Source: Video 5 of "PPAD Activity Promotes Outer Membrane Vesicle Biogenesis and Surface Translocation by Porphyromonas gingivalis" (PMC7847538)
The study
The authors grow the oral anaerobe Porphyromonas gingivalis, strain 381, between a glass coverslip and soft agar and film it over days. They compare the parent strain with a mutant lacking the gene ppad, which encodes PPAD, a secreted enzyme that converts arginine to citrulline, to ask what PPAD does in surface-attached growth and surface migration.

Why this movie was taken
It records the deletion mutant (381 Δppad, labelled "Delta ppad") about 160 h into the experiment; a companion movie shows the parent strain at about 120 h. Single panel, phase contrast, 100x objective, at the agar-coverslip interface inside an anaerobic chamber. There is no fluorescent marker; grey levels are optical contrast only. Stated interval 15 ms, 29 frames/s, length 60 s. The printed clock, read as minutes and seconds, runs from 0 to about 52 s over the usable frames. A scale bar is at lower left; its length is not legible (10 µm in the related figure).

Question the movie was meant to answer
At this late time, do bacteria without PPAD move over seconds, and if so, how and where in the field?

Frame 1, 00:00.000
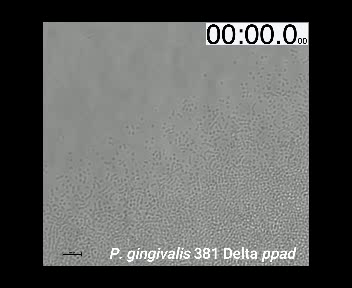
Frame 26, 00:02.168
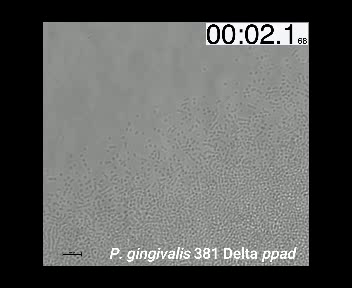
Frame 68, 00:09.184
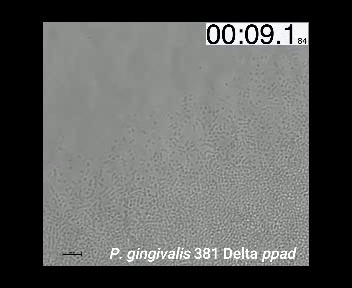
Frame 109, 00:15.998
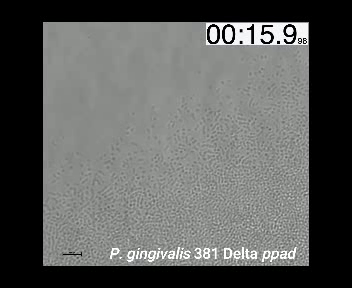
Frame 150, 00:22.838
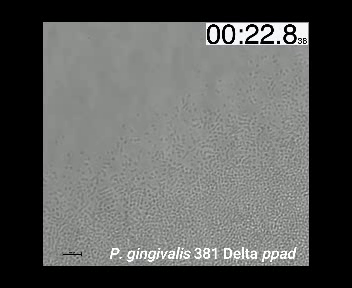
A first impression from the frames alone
Abrupt switch from mobile to arrested cells where density changes only modestly. Seen: rim cells turn and swap neighbours within about a second, while cells a few spacings inward keep the same pattern for 52 s. The earlier notes put the rim beside the layer at about two thirds of the layer's density. Inference: a step this sharp suggests either a jamming or glass-like threshold, or a layer whose cells are bonded to each other, to the glass or by matrix. A jammed layer should still show jitter inside each cage and slow loosening near its edge, whereas a bonded one should not. Nothing in the background predicts a two-state colony.

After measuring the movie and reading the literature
Bacteria at the edge move; the interior barely moves
In one movie of a sheet of gum-disease bacteria lacking one enzyme, cells in a band at the edge rearrange within a second or two while most of those further in hold their places for most of a minute, but the change is a steep, continuous slowdown rather than a clean on/off switch, and the claim that crowding hardly changes there is not safe in so small a video.

Limits first. This is one movie of the mutant. Tests that would settle the cause (dilution, matrix digestion, killed cells, beads) cannot be run, and the first reader's two key words, abrupt and modest, both fail or weaken on measurement.

What is there. The sheet has a loose outer rim where the pattern is half lost in one to two seconds, and an inner layer that is still largely recognisable after 44 seconds. Of spots marked once, 1 of 106 in the outer 20 pixels stay put, against 232 of 320 well inside; chance alone would give 1 and 115, so the pattern correlation is the firmer evidence. The file repeats frames and is strongly compressed, so I used images about four seconds apart in which the whole picture is refreshed. The contrast survives, drift is negligible, and brightness and contrast show no step there. The mobile area is constant.

What is not there is a clean switch. Relaxation slows from about 1 to 2, 3, 7 and then over 44 seconds behind the front, and the outer part of the layer keeps loosening with depth. The local crossing is about 11 pixels in the median place, but sharp in some and broad in others. Pattern correlation saturates once cells have moved about a pixel, which makes a steep slowdown look like two states.

The density premise is unsafe. Parent cells shrunk to this pixel size, truly 17-20 per 100 square pixels, are counted as about 4.5, and a simulation agrees that counts saturate.

Meaning. Crowding is favoured, not shown: at the same distance from the front, denser patches near the boundary move less, though 4 of 9 distance bands show no such relation. Such slowing is ordinary; dense E. coli do it, a colloidal glass with a free edge shows a similar gradient, and earlier work on this species already invoked hindrance by neighbours or obstacles. Attachment remains a serious rival: in the parent movie 19 of 35 sparse spots are fixed, the authors place attachment after this stage, and a gradient of attachment could mimic everything seen. B. subtilis gives a precedent. Deep cage jitter is unresolved, with two measures disagreeing.

The paper reports that cells move at this stage but, in the text, Fig. 1 and Figs S1, S2 and S5, does not map the arrested layer. One movie per strain, at different ages and magnifications, supports no conclusion about PPAD.

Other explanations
1. Attachment to glass or matrix bonding sets the arrest (about 35%). For: in Video S4, 19 of 35 (54%) spots with 0-2 neighbours within 12 px are static while others nearby move; the paper labels late stages as surface attachment and adherent cells; the PMC6367333 abstract reports more mutant cells attaching. A gradient of attachment would also give a graded edge and could itself raise density. Against: only 5 of 150 spots in the mutant rim are fixed. 2. Edge of the liquid film, or agar pressing on the inner cells (about 8%): brightness is flat within about 1 grey level across the step; no beads, so untested. 3. Compression or focus artefact as the whole cause (about 2%): the step survives in whole-picture refreshes and contrast rises smoothly (5.2, 5.7, 6.0, 6.0, 6.4). Deep texture may still be unresolved or multilayered. 4. Dead or non-growing inner cells: untestable here; PMC6775972 reports dead cells in late aggregates.

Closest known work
Nearest: PMC6775972 (opened), same species, parent strain and chamber: tracks only the slowest 10-20% of cells, MSD exponent about 0.6, says such motion arises when objects are hindered by neighbours or obstacles; beads immobile; sprA and mfa5 mutants not motile. What is left as new: only the map of mobility against distance in one mutant movie. PMC11238424 (opened): E. coli become a glass as area fraction rises (critical 0.85-0.88); steep slowdown over a small density change, but in a uniform swimming population without an edge. PMC9200279 (opened): B. subtilis swarm beside stationary aggregates, explained by matrix-producing cells rather than density alone; precedent for the attachment rival. PMC9633806 (opened): passive 2D colloidal glass with a liquid surface film and a faster layer beneath; similar gradient. PMC11773418 (opened): another oral T9SS bacterium, C. ochracea, with distinct motile and nonmotile swarm regions. PMC6367333: abstract only, from search.

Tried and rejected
Drift (0.15 px or less) and codec freezing rejected as causes. A sigma-8 correlation map was too blurred for edge width. The boundary drawn from mobility was circular and was replaced by the density front; the apparent effect of position at fixed density is not used. The shifted-spot control showed that re-finding spots in the packed layer succeeds by chance in 115 of 320, so spot counts there are not used alone. Tracking through the rim failed (15-36% of spots re-found within 1.5 px after 4 s or more), so no MSD exponent is given. Automatic bar measurement failed; length (about 19 px in S5, 45 px in S4) was read from the enlarged picture, label illegible. Densities of the two movies are not compared.

